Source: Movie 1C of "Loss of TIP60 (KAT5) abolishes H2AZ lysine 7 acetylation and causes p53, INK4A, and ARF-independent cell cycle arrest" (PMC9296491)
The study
The authors delete the TIP60 gene inducibly in human and mouse cells and test what this does to proliferation, survival, histone acetylation and gene expression.

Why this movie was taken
It is one of three live-imaging movies of iC-TIP60 U2OS cells (human osteosarcoma line); the others show untreated cells and cells freshly given doxycycline. The cells carry constitutive Cas9 and a doxycycline-inducible guide RNA against TIP60. Here doxycycline was given for 3 days before filming started. Single panel: brightfield (grey) overlaid with GFP (green). GFP marks the inducible guide RNA construct; it does not directly report loss of TIP60 in a cell. The Cas9 tag (mCherry) is not part of the overlay. IncuCyte S3, 10x objective. Printed clock runs from 0 to 2 d 12 h; 31 frames, so about 2 h apart if evenly spaced. Scale bar 400 µm; field 1.75 x 1.29 mm.

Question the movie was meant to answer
How do individual cells behave over the days after TIP60 deletion has been induced, in terms of division, shape and survival?

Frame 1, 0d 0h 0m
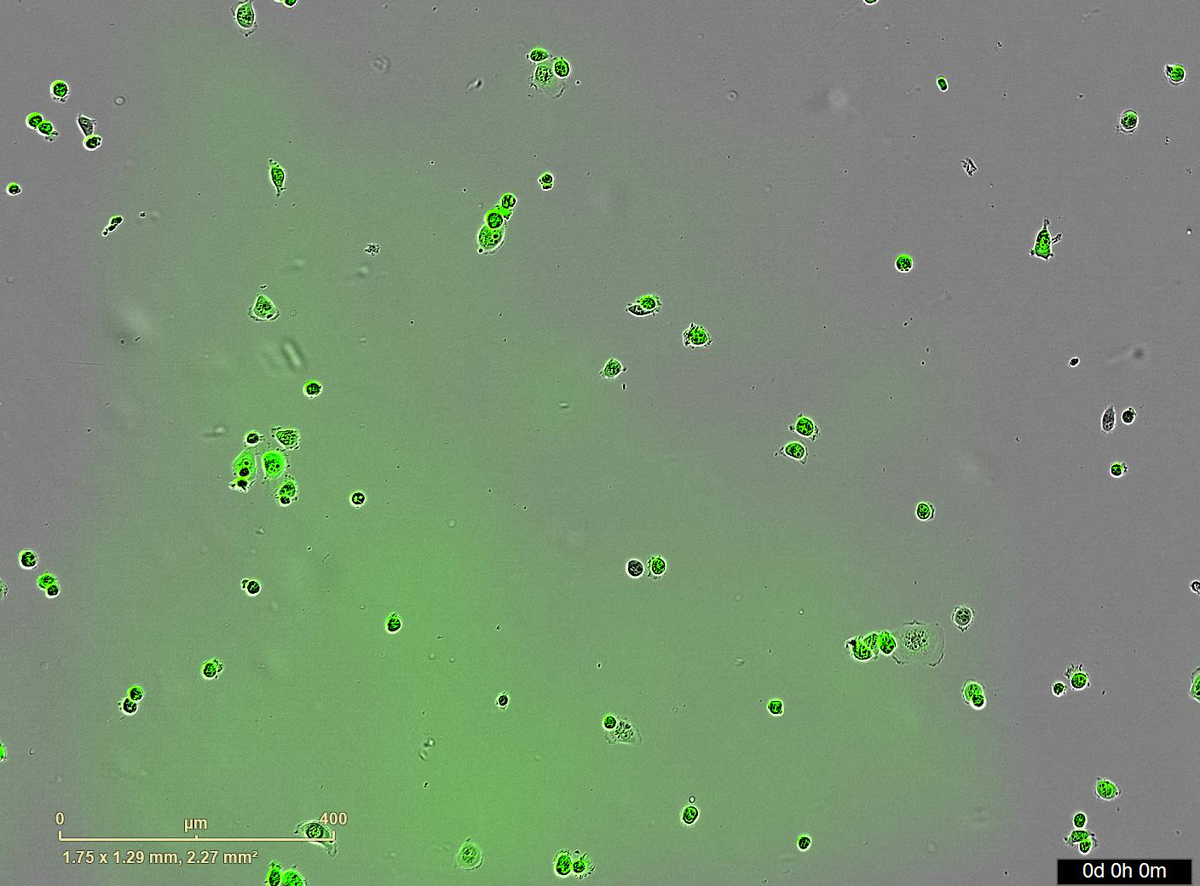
These are U2OS cells, adherent osteosarcoma cells that normally flatten on the dish, crawl, and round up briefly to divide. TIP60 is the catalytic subunit of a large chromatin complex; in other work it acetylates H4, H2A and the variant H2A.Z, supporting transcription and DNA repair. Here constitutive Cas9 has had three days of doxycycline-induced guide RNA with which to cut the TIP60 gene. Editing can differ between cells, and existing protein and acetyl marks must decay or be diluted by division, so loss of function probably arrives unevenly. The movie asks whether the cells still divide, change shape or die.

The cells are now sparse and mostly poorly spread. Many are compact and round, singly or in small groups, while others are anchored by short, spiky edge protrusions. Only a few have flattened, most strikingly one very broad, thin cell beside a compact cluster. Most cells carry GFP at varying levels, so the construct is widely present, though knockout cannot be read from it; thin cells also look dimmer. The rounding probably reflects recent replating, with many cells still attaching, but mitosis, poor adhesion or death could look similar. Later frames should separate these: attaching cells will spread, mitotic cells will split, and dying cells will shrink or fragment.

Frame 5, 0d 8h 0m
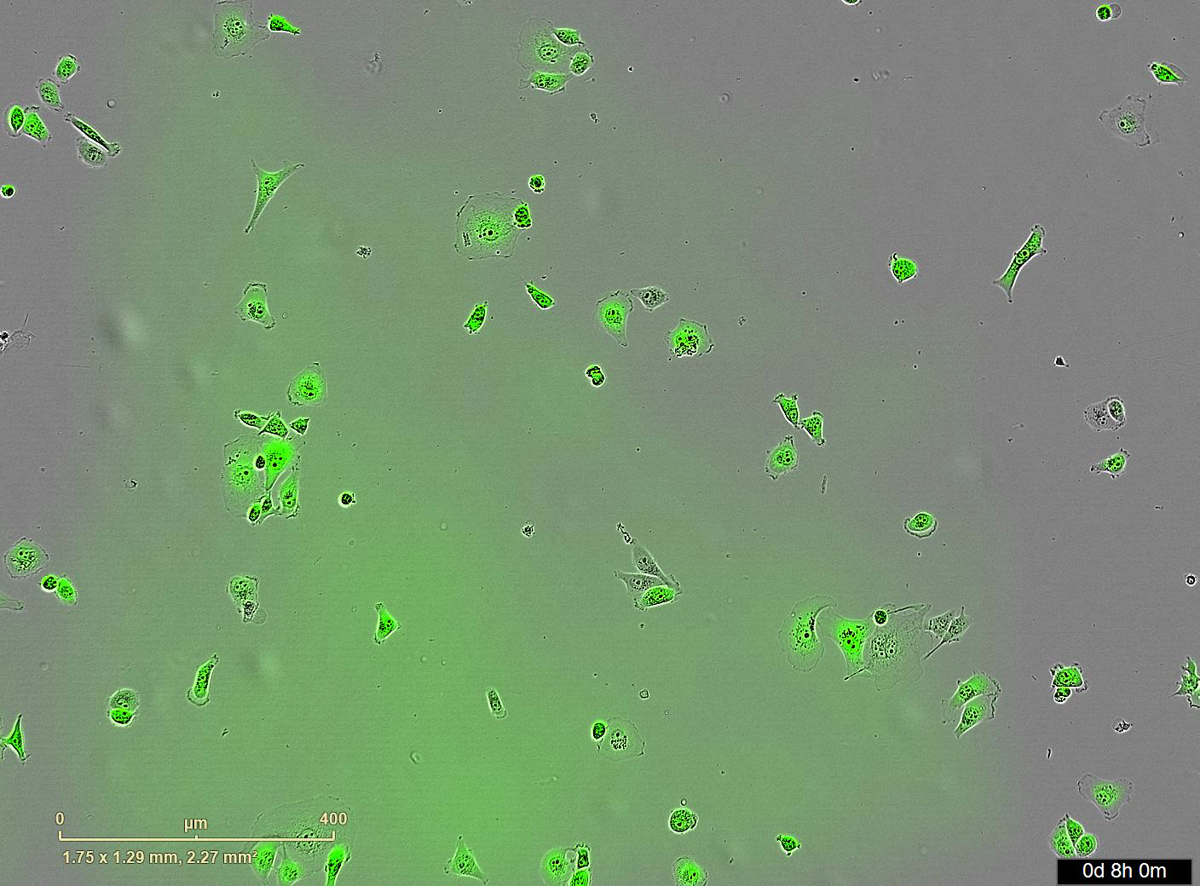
Most of the cells are attaching and spreading, which supports the earlier reading that many round cells were newly plated rather than dying. Within the first 2–4 h they flatten, then become polygonal or spindle-shaped and crawl. This requires adhesions and actin-driven protrusion, so these functions remain available after three days of induction. GFP looks dimmer in flattened cells partly because they are thinner, so this need not mean reduced expression.

At least one cell appears to divide: the faint round member of a separated pair near the middle of the field becomes two faint cells by 2–4 h, and both spread beside their brighter neighbour. Another cell, spread until 6 h, is now compact and two-lobed; it is probably dividing, although early death could look similar.

Recovery is uneven. A few cells become very broad, about 100 µm across, while others stay small and round, perhaps poorly viable. Whether these differences reflect TIP60 loss cannot be told yet.

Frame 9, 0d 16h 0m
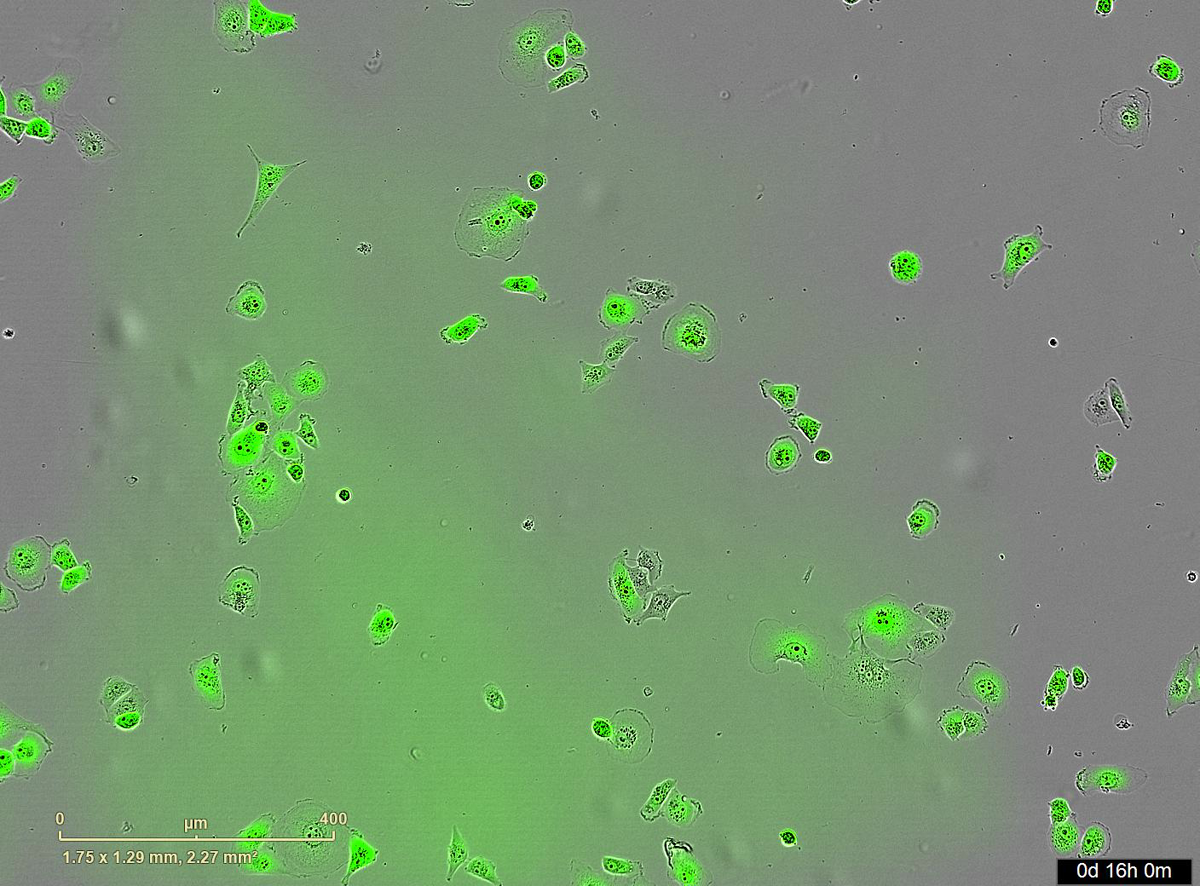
Several cells complete mitosis, so the division machinery is still working in at least part of this induced population. The compact two-lobed cell left open earlier resolves into two spreading daughters by 10 h, making it a division rather than a death. A flattened GFP-positive cell beside the large cluster rounds up at 10 h and is replaced by two spread cells at 12 h, a brisk mitotic course, and a bright cell at the lower right does the same. These cells may be unedited, or may still carry enough TIP60 protein and acetylation to cycle; GFP cannot distinguish them.

Some round cells recover late: one in the pair near the left edge flattens by 16 h. Others remain small and dense. One does die: a small round GFP-positive cell stuck to that lower-right bright cell blebs, breaks into beads at 14 h, probably by apoptosis, and leaves a remnant on its neighbour. The broadest cells stay adherent and mobile but do not visibly divide; their size may mean growth without division, though eight hours is too short to call arrest.

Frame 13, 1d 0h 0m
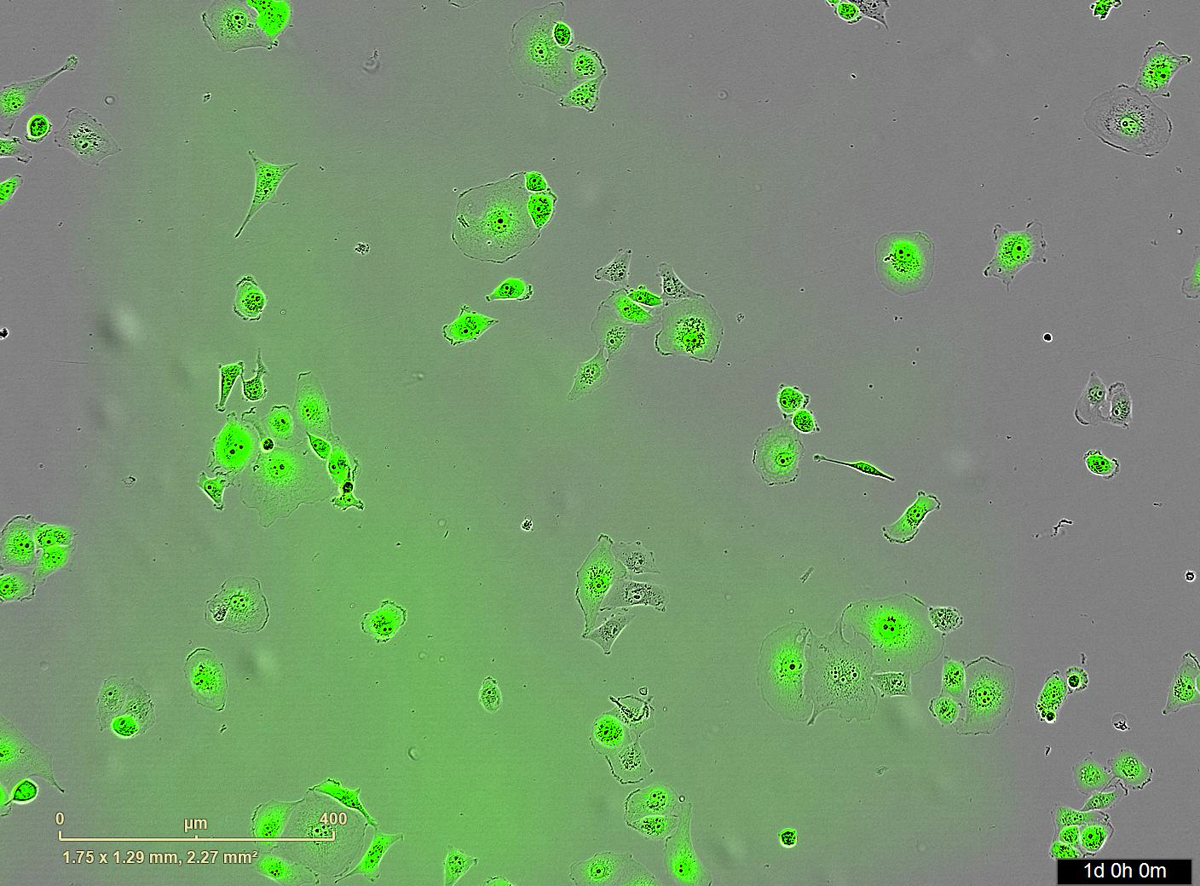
The population is still splitting into two behaviours: some cells cycle while others keep enlarging. One GFP-bright cell in the central group is flat at 16 h, round at 18 h and two cells by 20 h, so its spindle, cytokinesis and re-spreading all work on a normal-looking timescale. A flattened cell in the cluster at the lower right also probably divides, appearing as two compact bodies at 22 h and two spread cells at 24 h.

The broad cells do not visibly divide. The one near the upper-right corner widens from roughly 75 to 125 µm, so growth or spreading is continuing without mitosis. This would fit a delayed cell cycle, but a long interphase remains possible.

Two more round cells prove viable: one spreads into a broad disc, another into a thin spindle. Calling the remaining round cells poorly viable was therefore too pessimistic for some, though several dense ones never spread. There is no wave of death, so any TIP60 loss is not acutely lethal here.

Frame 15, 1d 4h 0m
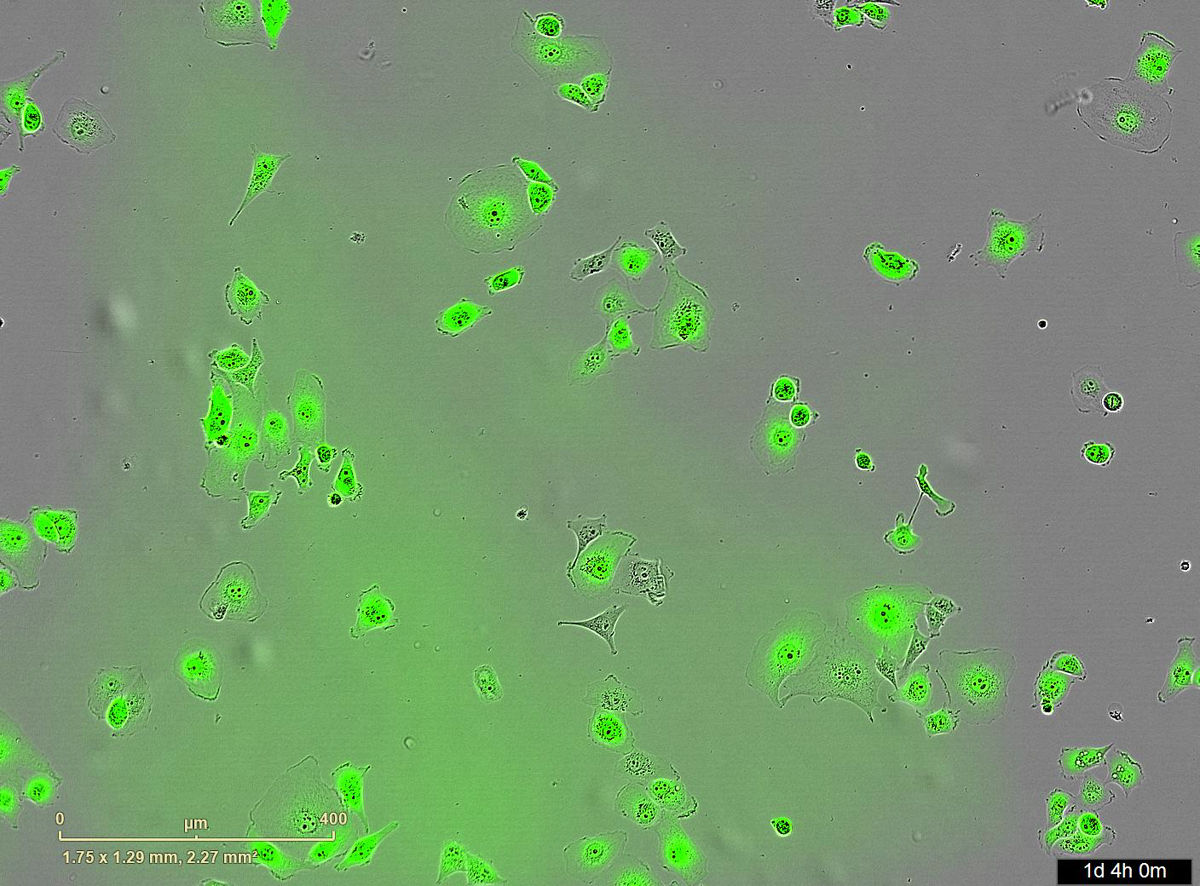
Cells are still passing through mitosis, and one gives the clearest view yet. An elongated GFP-positive cell rounds up by 26 h with a band across its middle, probably the aligned chromosomes. By 28 h it is two spreading daughters joined by a taut thread about 50 µm long. The thread is most likely the intercellular bridge stretched as the daughters crawl apart before abscission; a chromatin bridge from faulty segregation can't be excluded. Two faint cells next to the broad cells at the lower right also seem to divide, so cycling continues there beside large neighbours that do not.

The two daughters born at 22–24 h in the lower-right cluster begin to fill with small clear vacuoles, an early sign of stress or fluid uptake in cells that have just divided. The thin spindle that had recently spread retracts into a small body by 26 h and stays so, without splitting; its adhesion may be failing, or it may be resting. The broad disc contracts into a crescent-shaped, probably migrating cell, so spreading is reversible and not itself a sign of arrest. One faint cell at the right is newly round, with mitosis or death still open.

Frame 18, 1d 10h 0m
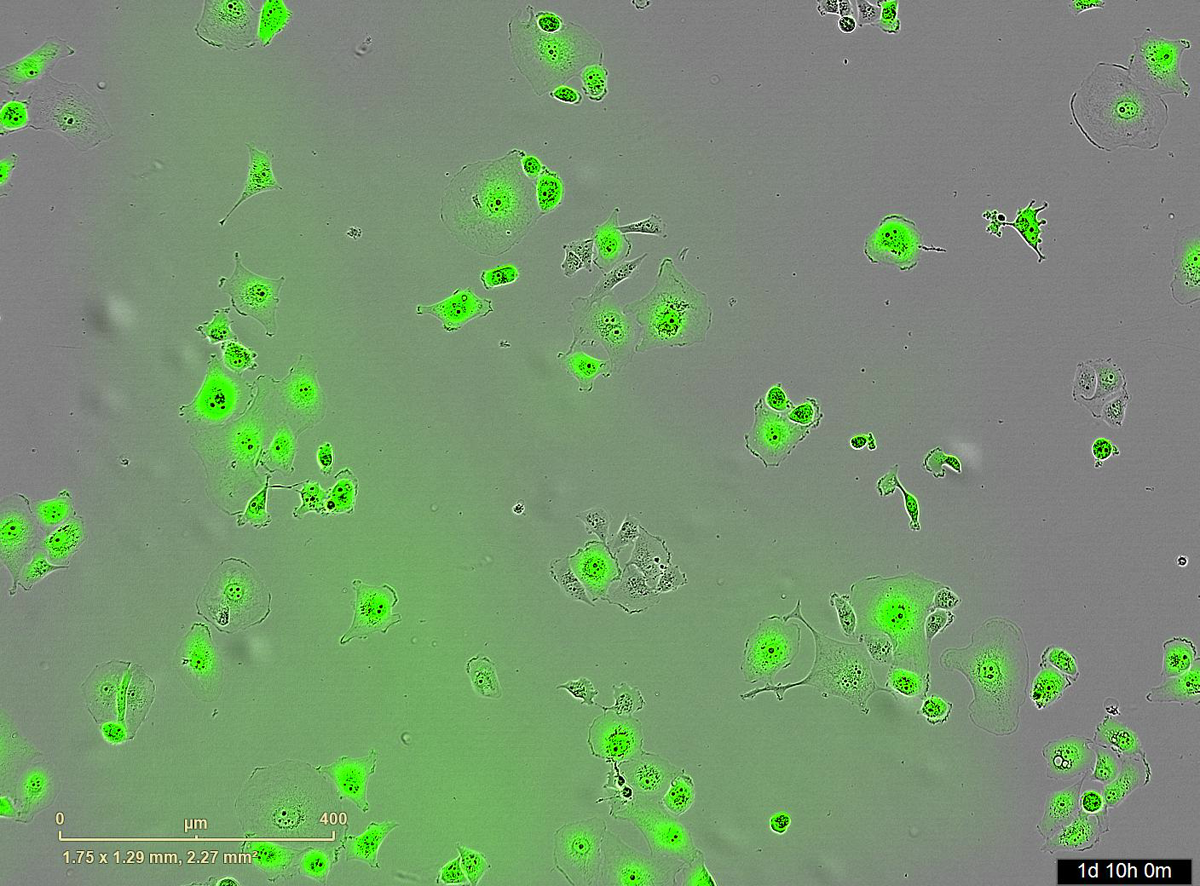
GFP-faint cells supply most of the new divisions, while one earlier division elsewhere is being undone. The three around one GFP-bright cell in the middle of the field become six between 28 and 34 h, while the bright cell stays intact. Another faint cell, in the group above them, is two compact bodies at 30 h and two spread daughters later, and the round one at the right also divided. Low in the central column, a faint cell rounds at 32 h with a band across it and is a pair by 34 h; another is then two compact bodies held by retraction fibres, probably in late mitosis. These cells are faint even when compact, so low expression of the construct is likely. They may make too little guide to be edited, but that is a guess.

In the upper-central group, two GFP-positive sisters born at 8–10 h, still joined by a narrow process at 26 h, share one continuous cytoplasm by 30 h and form a single cell with two nuclei by 32 h. Abscission probably never finished and the bridge reopened; fusion is the alternative.

Broad cells remain undivided. One well-spread GFP-positive cell narrows by 30 h and retracts into a spiky body with fragments by 32 h, with death or deep retraction open.

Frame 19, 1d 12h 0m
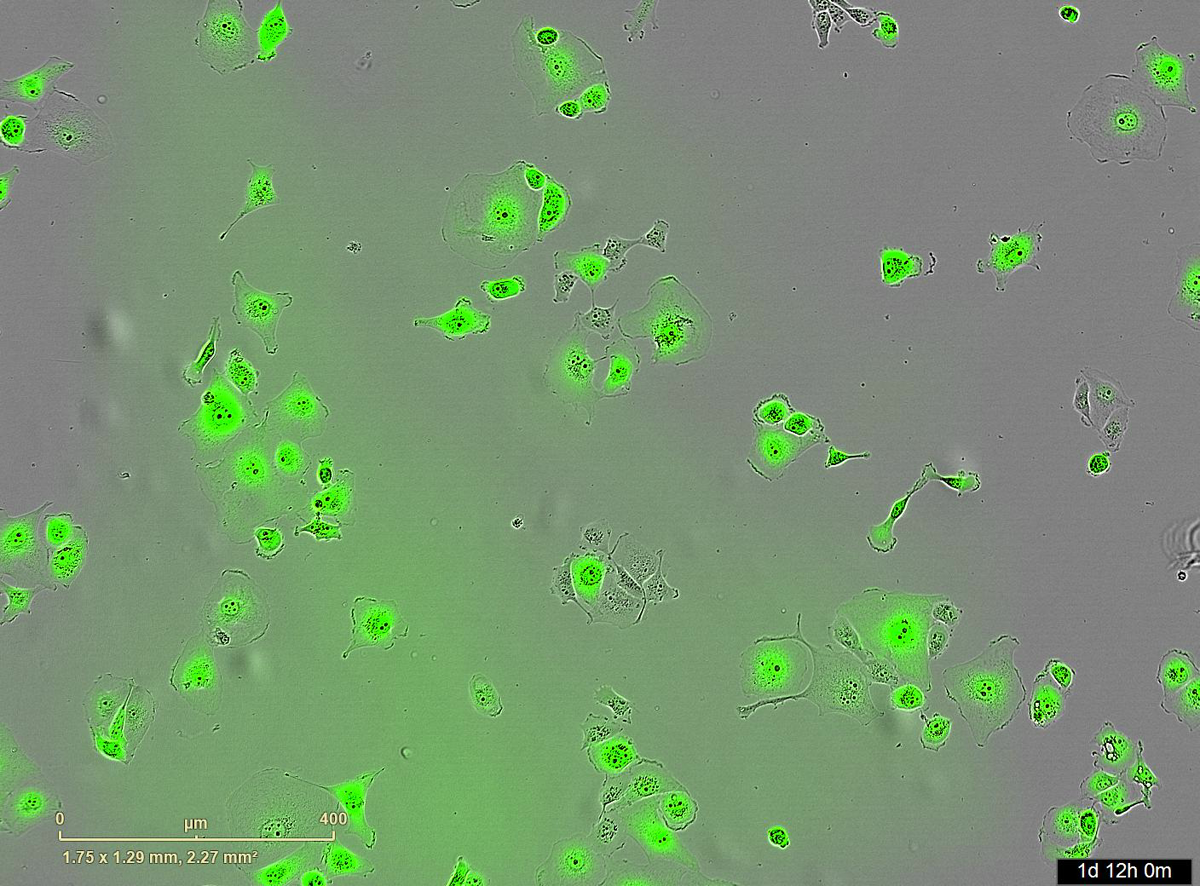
Motility and spreading dominate this interval, and some cells that looked close to death recover. The spiky GFP-positive cell with fragments is again a flat cell with visible nucleoli and only a little debris at its edge, so it made a deep, reversible retraction, perhaps with shed membrane. Beside the central-right trio, the small dense body left by the former thin spindle cell also extends into a wedge with a tail, so compaction alone is a poor marker of death.

Nearby, two elongated cells now touch by thin rear processes, while each has shifted its broad lamella to the opposite end. Such repolarisation after contact probably reflects contact inhibition of locomotion, so their actin and adhesion control still works.

One mitosis completes: the two compact faint bodies low in the central column are now two spread cells, with no debris left behind. The faint cells around the GFP-bright cell remain interphase-like, and the broad cells stay undivided, a lengthening lag that fits slowed cycling without proving arrest. The binucleate cell stays spread with both nuclei in one cytoplasm, so its merger was not a brief overlap.

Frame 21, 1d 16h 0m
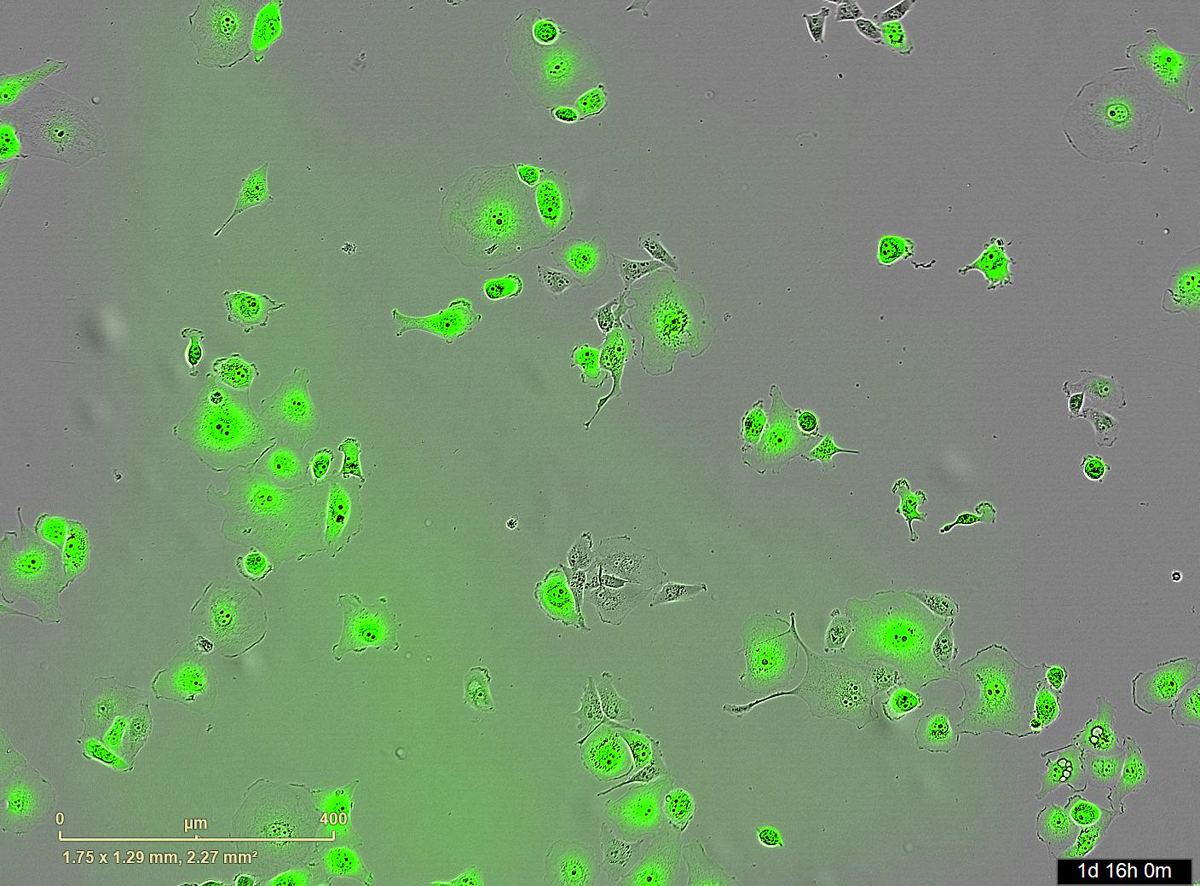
Shape remodelling dominates again, and no cell clearly completes mitosis in these four hours. The six faint cells around the GFP-bright cell are still six, although one has crawled to the edge of the group. Their divisions were clustered, so a shared interphase explains this pause as well as slowed cycling does.

In the upper-central group, the broad binucleate GFP-positive cell pulls in its margin by 38 h. By 40 h it is a narrow, long-tailed cell beside its brighter neighbour, still with two sets of nucleoli. Breadth is therefore a spreading state, not a stable sign of arrest. The two touching elongated cells both contract into knobbly bodies by 38 h, then separate by 40 h, consistent with contact repulsion.

In the lower-right cluster, the large clear vacuoles persist and enlarge in two cells, probably the sisters in which they first appeared about twelve hours ago. One of these cells retracts into a spiky body at 38 h and has re-spread by 40 h, its vacuoles intact. These may be macropinosomes, swollen endolysosomes or engulfed debris. They suggest stress but do not identify TIP60 loss, and both cells remain attached.

